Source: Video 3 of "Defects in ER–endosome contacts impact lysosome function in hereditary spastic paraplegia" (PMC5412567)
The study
The authors use cultured human and mouse cells, including cells depleted of the microtubule-severing enzyme spastin, to study tubules that form on endosomes, their relationship to the endoplasmic reticulum (ER), and the role of spastin.

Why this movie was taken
It adds an ER marker to live imaging of endosomes. Living MRC5 cells (human fibroblasts) stably express GFP-SNX1 (green, marks endosomes and their tubules) and transiently express RFP-KDEL (red, ER). Left column: mock-transfected cell. Right column: spastin siRNA knockdown (KD) cell. Top row: GFP-SNX1 alone; bottom row: the same cell with both colours. The inset at the lower right of each panel enlarges the white boxed area. Both colours were recorded simultaneously and continuously at 400 ms exposure per frame; ER-endosome images were deconvolved for figures. Printed clocks start at 0.00 s; in the last frame they read 5.60 s (left) and 11.60 s (right), so the left sequence is shorter; whether it holds or repeats is unsure. Scale bar 10 µm in the main panels.

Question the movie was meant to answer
How do GFP-SNX1 structures change over time, where are they relative to the ER as they do so, and does this differ between the mock and spastin KD cells?

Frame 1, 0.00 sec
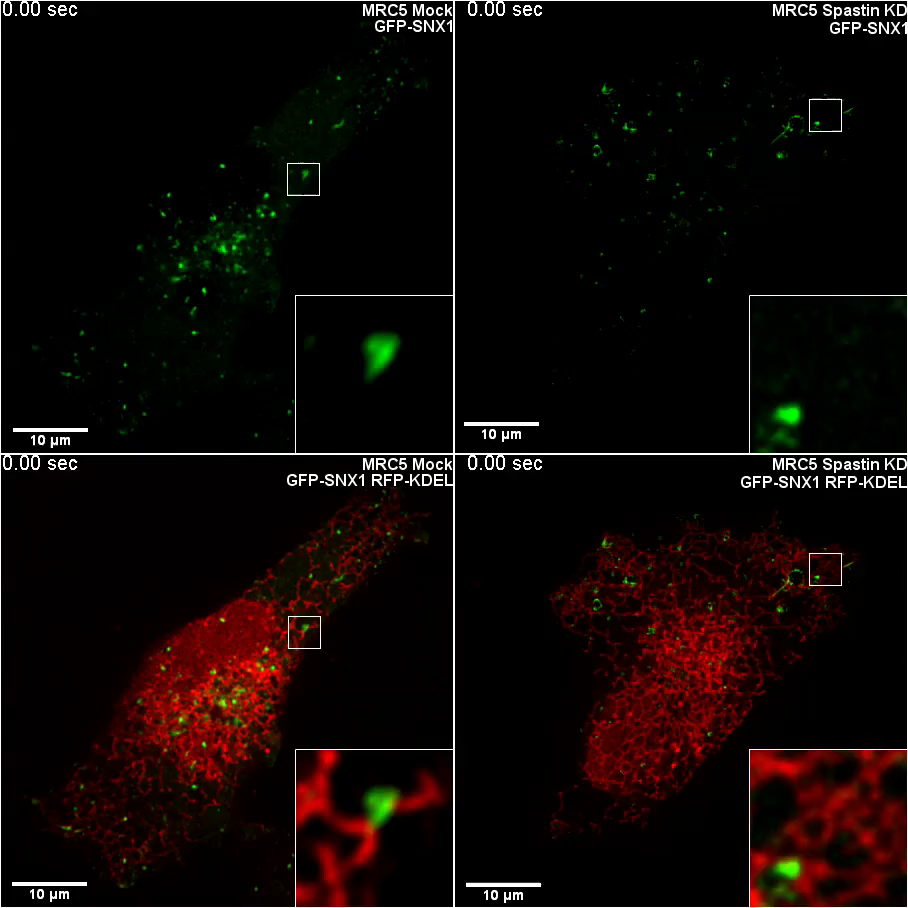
Sorting endosomes in these two fibroblasts are dividing cargo between degradation and recycling. SNX1, a curvature-sensing retromer-associated sorting nexin, coats the endosomal domains that are drawn out into tubules, which normally break off as carriers for cargo returning to the Golgi or cell surface. RFP-KDEL fills the ER lumen, showing the network that threads between endosomes. In other work, ER tubules contact endosome buds just before fission and define where and when they divide [PMC9481738]. Spastin severs microtubules, and one isoform sits in the ER membrane, so it could link ER contact, microtubules and tubule breakage. The test is whether SNX1 tubules divide where the ER meets them, and whether that fails without spastin.

At the start, the mock cell's SNX1 is mostly in compact puncta, densest in the ER-rich region beside the nucleus. The enlarged endosome tapers to a point, perhaps an emerging tubule, and lies against an ER branch. In the knockdown cell, SNX1 outlines several ring-like endosomes, one with a straight tubule about 3 µm long running from its coat, and a thin rod about 1.6 µm long lies near the cell edge with a small SNX1 spot against it. The enlarged endosome is still compact, within the ER mesh. The ER remains reticular in both cells. Long tubules would fit failed fission, but one frame cannot separate that from faster growth, and overlap at this resolution does not prove membrane contact.

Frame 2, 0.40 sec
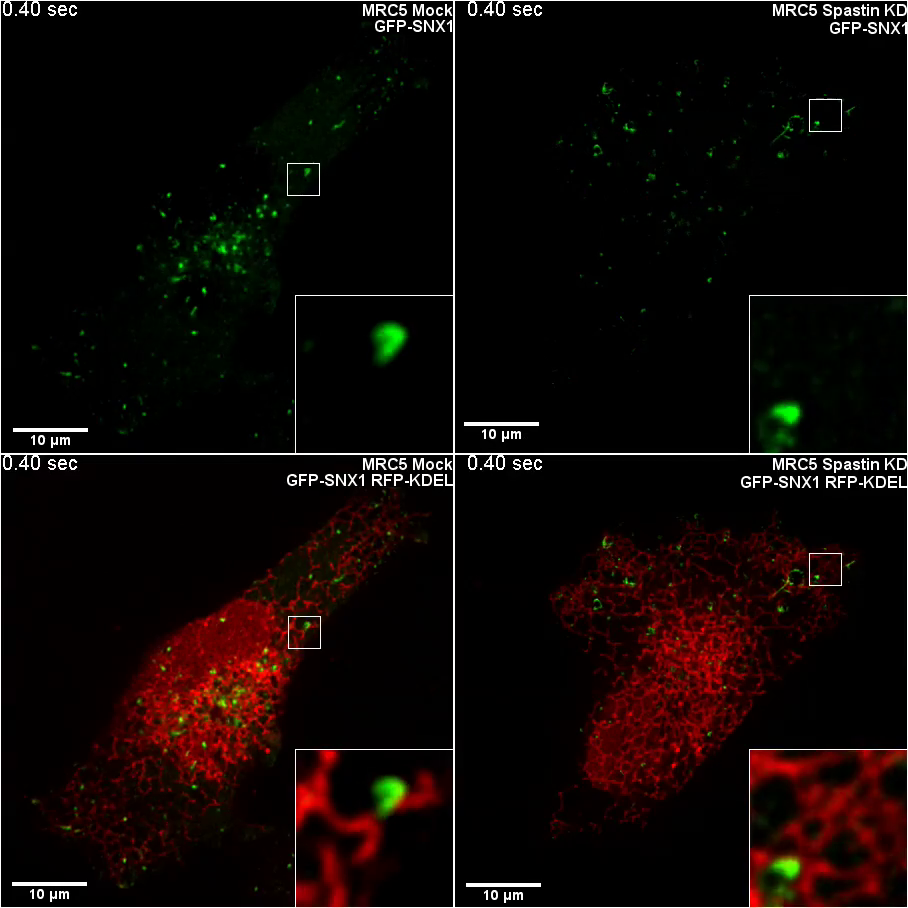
The mock cell's enlarged endosome moves about 0.4 µm away from the ER junction beneath it, and its pointed end shortens and rounds slightly, while the neighbouring ER branch hardly moves. That is close to 1 µm/s, fast enough for a microtubule motor pulling on it, but a single step could equally be local jostling. No separate SNX1 fragment appears, so the shorter point gives no evidence of fission; the earlier suggestion of an emerging tubule is now weaker, since a tilt or slight refocusing could also change the outline.

In the spastin-depleted cell, the long tubule stays straight and joined to the ring-shaped endosome. The rod at the cell edge now forms a Y with the small SNX1 spot, so the spot may be the endosome it grew from, or a neighbour touching it. The enlarged endosome stays compact and nearly still in its ER mesh, with fainter SNX1 just below it. Persistence over 0.4 s is too brief to show that fission has failed.

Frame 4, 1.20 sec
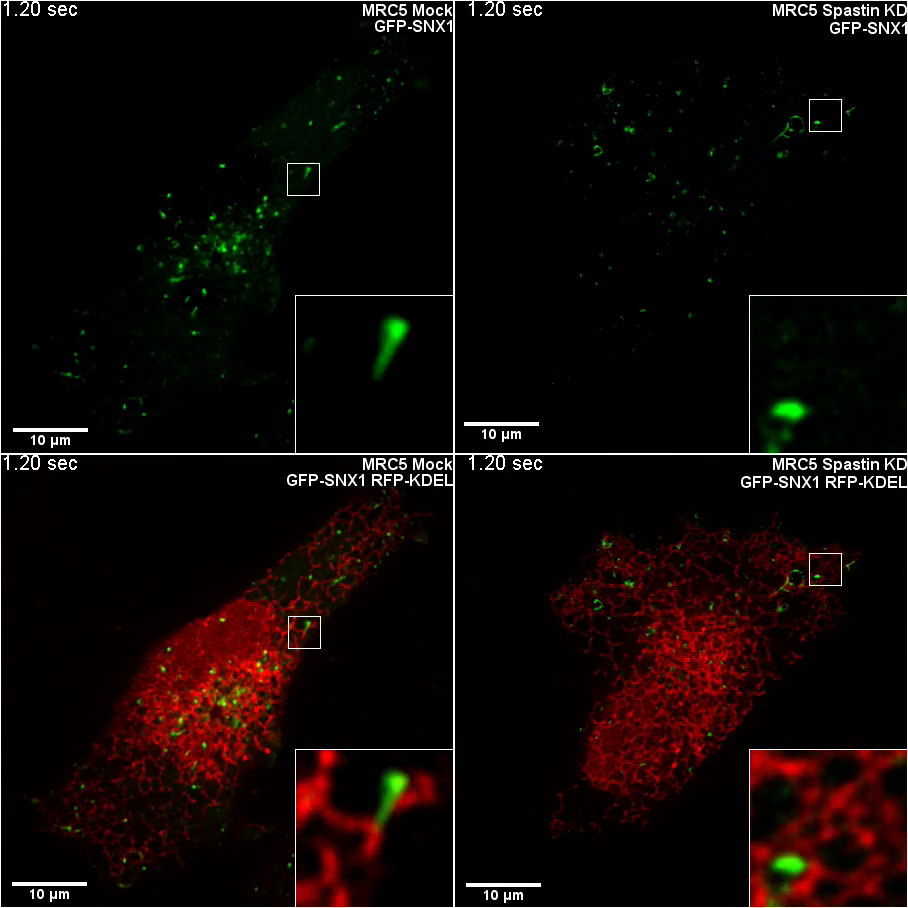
The mock cell's endosome is now drawing out an SNX1-coated tubule. Its short point lengthens progressively over 0.8 s into a straight tail, stretching the whole structure from about 1.1 to 1.7 µm. The tip advances toward the ER junction at roughly 0.5 µm/s while the rounded body shifts slightly the other way and narrows. This revives the emerging-tubule interpretation that the last note had weakened. The opposed movements suggest tension, probably from a microtubule motor pulling the tip or body while SNX1 stabilises the curved membrane, although neither motors nor microtubules are labelled. The tip now overlaps the ER junction, which has hardly moved, so the ER is in place for a possible contact. SNX1 remains continuous from body to tip, so there is no fission yet.

In the spastin-depleted cell, the enlarged endosome flattens and lengthens slightly within the ER mesh but extends no clear tubule. The tubules near the ring-shaped endosome and the cell edge persist, still over too short a time to demonstrate delayed fission.

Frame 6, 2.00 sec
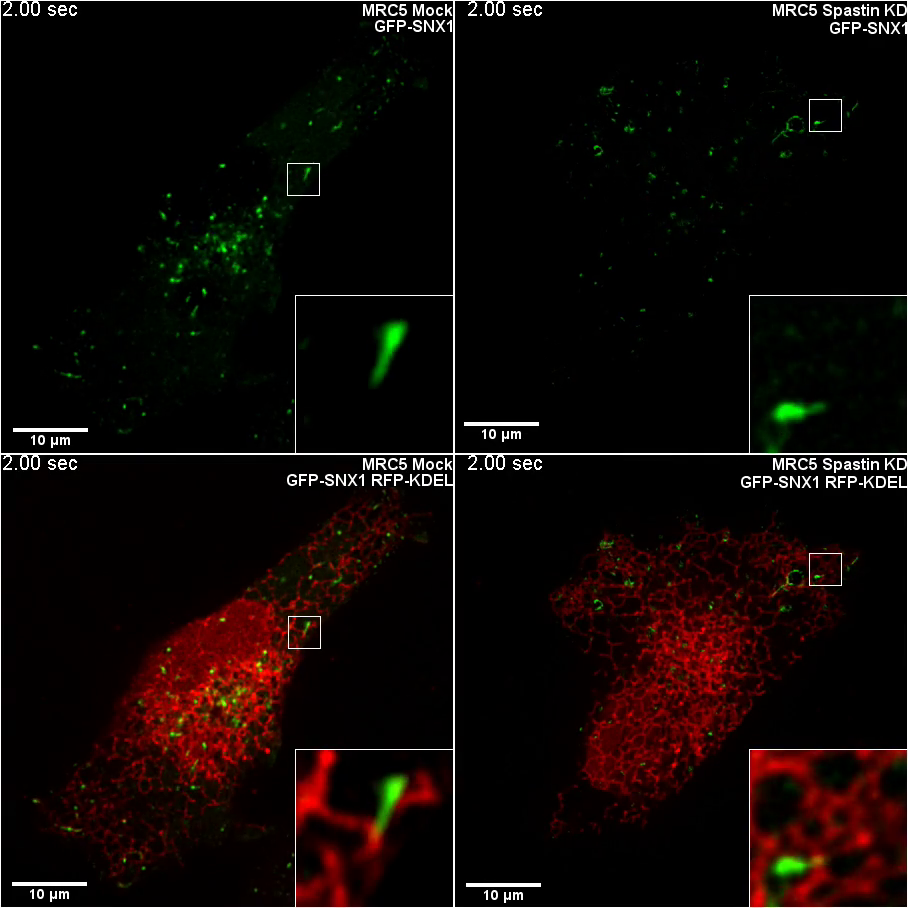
The spastin-depleted endosome now extends its own SNX1-coated tubule. A short bud at 1.60 s becomes a thin, straight process by 2.00 s, lengthening the structure from about 1.1 to 1.5 µm while its body barely moves. The tip's roughly 0.5 µm/s advance matches the earlier mock extension and would fit a motor drawing out membrane that SNX1 then coats, though SNX1 spreading onto an existing tubule could look the same. Spastin depletion therefore does not prevent tubule formation here, so any defect would more likely lie in a later step such as fission. The new tip overlaps an ER strand, so loss of spastin has not kept the tubule away from the ER either.

At the edge of the same cell, the SNX1 rod parts from the spot at its base. The two are still joined at 1.60 s, when the rod reaches its longest, and a clear gap separates them by 2.00 s. This could be a tubule dividing without spastin, or two touching structures moving apart. The tubule on the ring-shaped endosome stays attached.

In the mock cell, extension slows: the tip gains only about 0.2 µm and still overlaps the almost stationary ER junction. The body narrows toward the tail with SNX1 continuous, so neither enlarged tubule has divided.

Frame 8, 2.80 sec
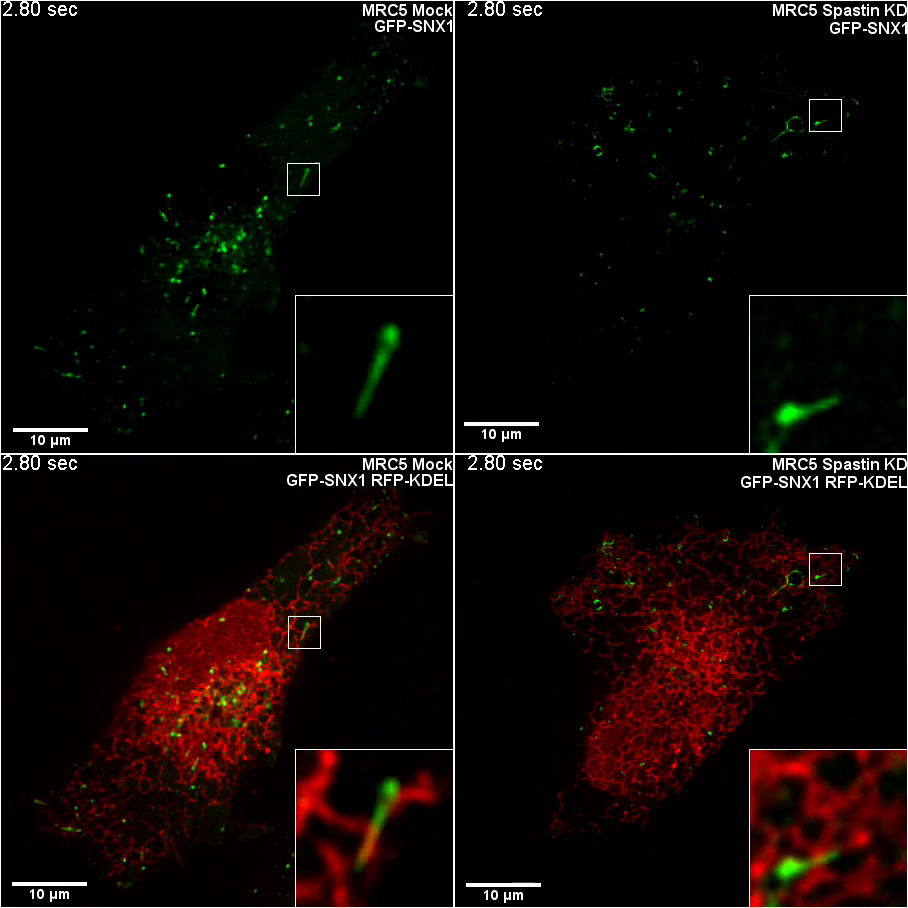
The mock endosome resumes drawing out its tubule after the brief slowdown. The tip advances about 1 µm in 0.8 s, mostly in the second half, stretching the structure from roughly 1.8 to 2.6 µm. Its far end hardly moves, so the tip is probably being pulled from an anchored body. The body shrinks to a small bead and SNX1 becomes dimmer there, consistent with membrane and coat being drawn into the tubule. The ER no longer meets only the tip: it overlaps the middle and lower tubule, with the tip reaching past the junction. SNX1 still continues across this overlap, so ER proximity has not yet been followed by fission.

The spastin-depleted tubule lengthens more slowly, by about 0.4 µm, from a nearly fixed body and still crosses an ER strand unbroken. The tubule on the ring-shaped endosome stays attached. At the cell edge, the freed rod moves farther from its former neighbour, to about 2 µm between centres, and curves as it goes. It looks shorter partly for that reason. The lasting separation fits a division in the spastin-depleted cell, although the two may only have been touching before.

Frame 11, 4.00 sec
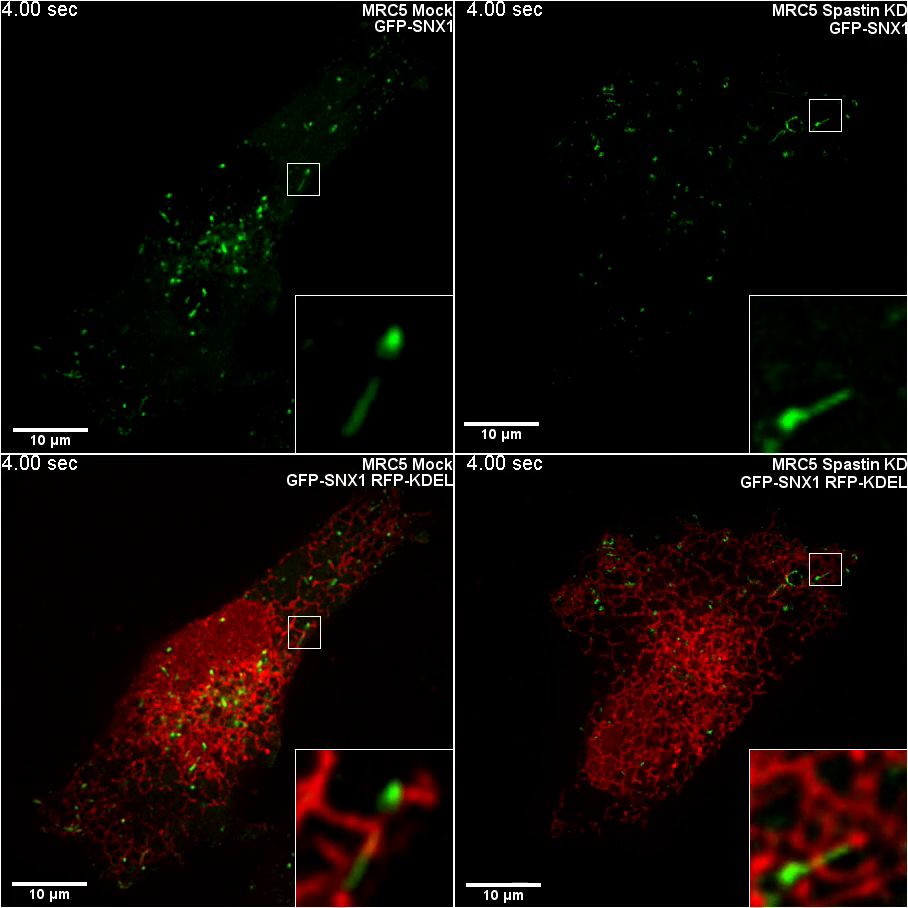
The mock endosome's tubule appears to break, releasing a probable SNX1-coated carrier. SNX1 stays continuous through 3.60 s with the tip almost stalled, though it has thinned where the tubule reaches the ER junction. By 4.00 s a gap of about 0.5 µm separates the body from a rod nearly 2 µm long. In that same 0.4 s the rod's far tip jumps about 0.5 µm away and the body becomes plumper and brighter, as if tension had been released and leftover neck membrane had drawn back. Coat loss from an intact neck could also leave a gap, but the rod's movement favours fission. The rod's new end overlaps the edge of the nearly stationary ER junction. Because the rod had just moved outward, and is too long to have come only from the part beyond the junction, the break probably lay a few tenths of a micrometre toward the parent. It was close to the ER crossing but cannot be placed exactly on it.

The spastin-depleted tubule slowly lengthens by about 0.3 µm to roughly 2.2 µm overall, still joined to its body across an ER strand. It started later, so its persistence is only suggestive. The tubule on the ring-shaped endosome becomes kinked rather than straight but stays attached.

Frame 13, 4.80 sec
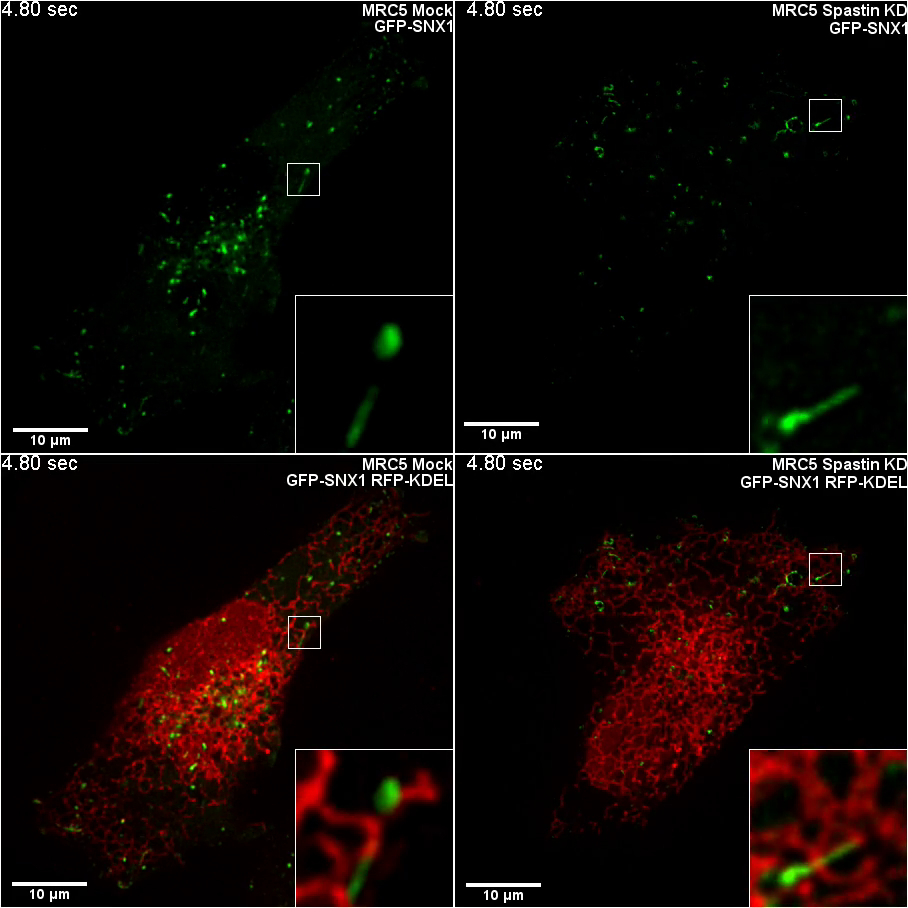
The mock carrier now moves away from its parent endosome, which strengthens the case for fission. The gap in SNX1 persists through 4.40 s, then widens to roughly 0.8 µm by 4.80 s as the rod slides about 0.3 µm outward at nearly constant length. Simple coat loss from an intact neck would not readily explain this separation, although a very thin uncoated tether cannot be excluded. The parent endosome becomes rounder, as expected when tension from the tubule is lost. The rod's rear end slips just past the nearly stationary ER junction but still overlaps ER, so the carrier has not visibly left the ER after the break.

The spastin-depleted tubule stays attached and lengthens by a further 0.2–0.3 µm across its ER strand. It is now about 3.2 s old, close to the age at which the mock tubule divided. ER overlap has therefore not been followed by fission here, but one tubule per condition cannot establish a delay.

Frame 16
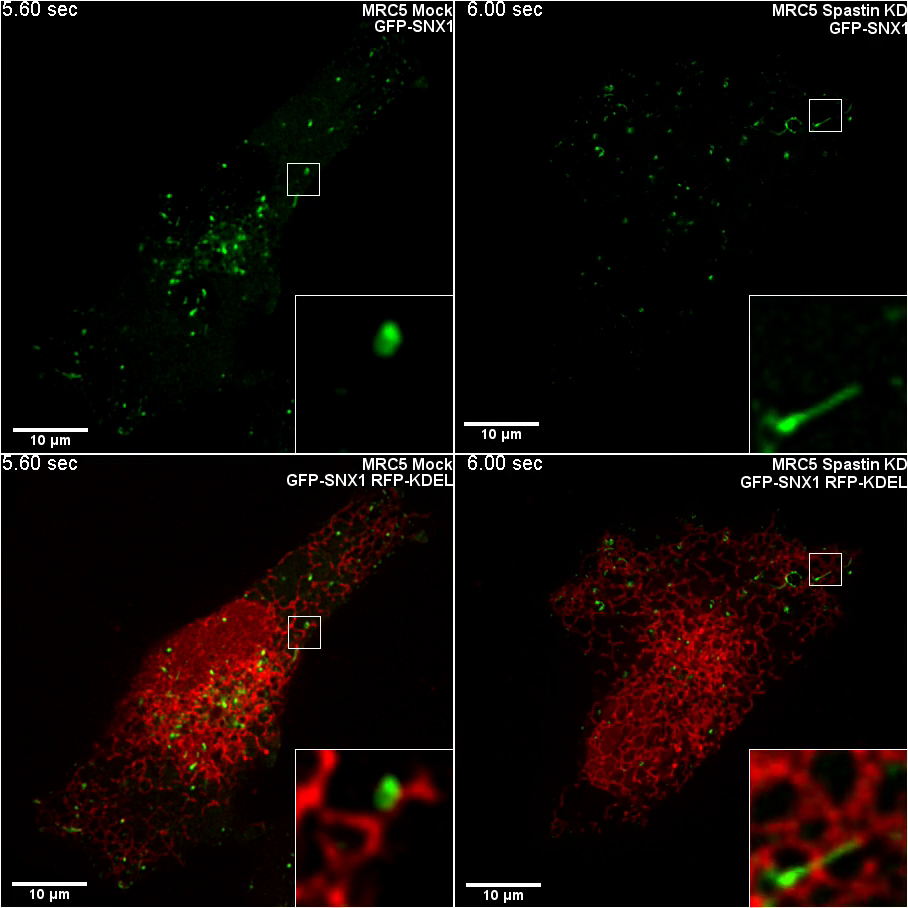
The mock cell's carrier now leaves for good, moving fast enough to suggest active transport. The rod's rear end jumps about 1 µm between 4.80 and 5.20 s. By 5.60 s, the likely same rod, still elongated, lies outside the enlarged area. Its average speed of about 2.5 µm/s, away from the parent and toward the perinuclear region, fits a microtubule motor, perhaps dynein, though none is labelled. The parent endosome briefly looks lobed, then compacts, and stays beside its ER branch. That makes a lasting thin tether unlikely, so fission is now well supported. The mock sequence appears to end here.

The spastin-depleted tubule stays joined to its body, with SNX1 continuous through the ER overlap. It has almost stopped lengthening at about 2 µm from body to tip and, at about 4.4 s old, has outlived the mock tubule. This fits delayed fission, but it remains a comparison of single tubules. The tubule on the ring-shaped endosome swings to a new direction while remaining attached. At the cell edge, the rod uncurls and drifts back toward its former neighbour without rejoining it.

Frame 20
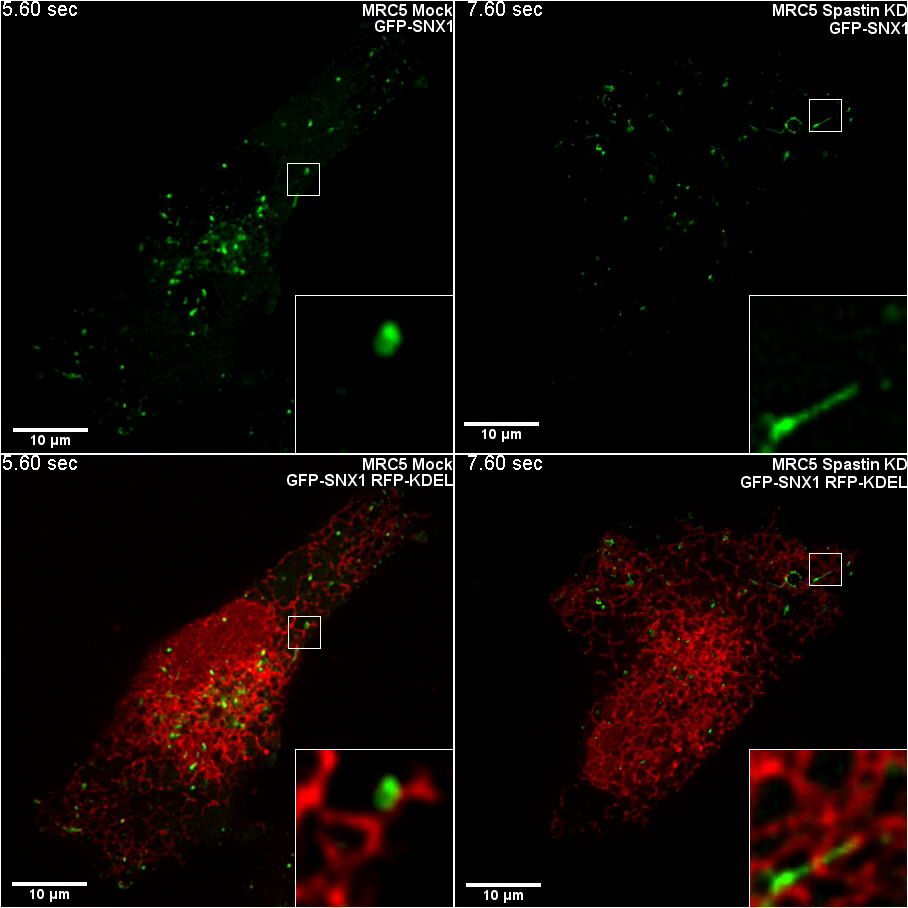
The spastin-depleted endosome holds its tubule at a plateau without dividing it. Over 1.6 s the tip does not advance, while the body creeps about 0.2 µm the other way, so the length from body to tip reaches about 2.2 µm with SNX1 continuous throughout. The tubule also stays straight and does not retract, so it is probably still under tension or supported along a microtubule, with pulling and membrane resistance roughly balanced. The mock tubule also stalled, but broke within about a second. This one has stayed stalled for longer and is now about 6 s old, well past the mock tubule's age at division. A separate small SNX1 spot has drifted in and now lies about 0.7 µm beyond the tip.

The surrounding ER mesh shifts only subtly, and ER still overlaps the middle and outer tubule. ER proximity therefore persists without fission, which fits a role for spastin after ER and tubule meet, although neither true contact nor microtubules can be seen. The bent tubule on the ring-shaped endosome also remains attached, so two tubules in this cell have now persisted.

The mock panels are held at 5.60 s and add no new evidence.

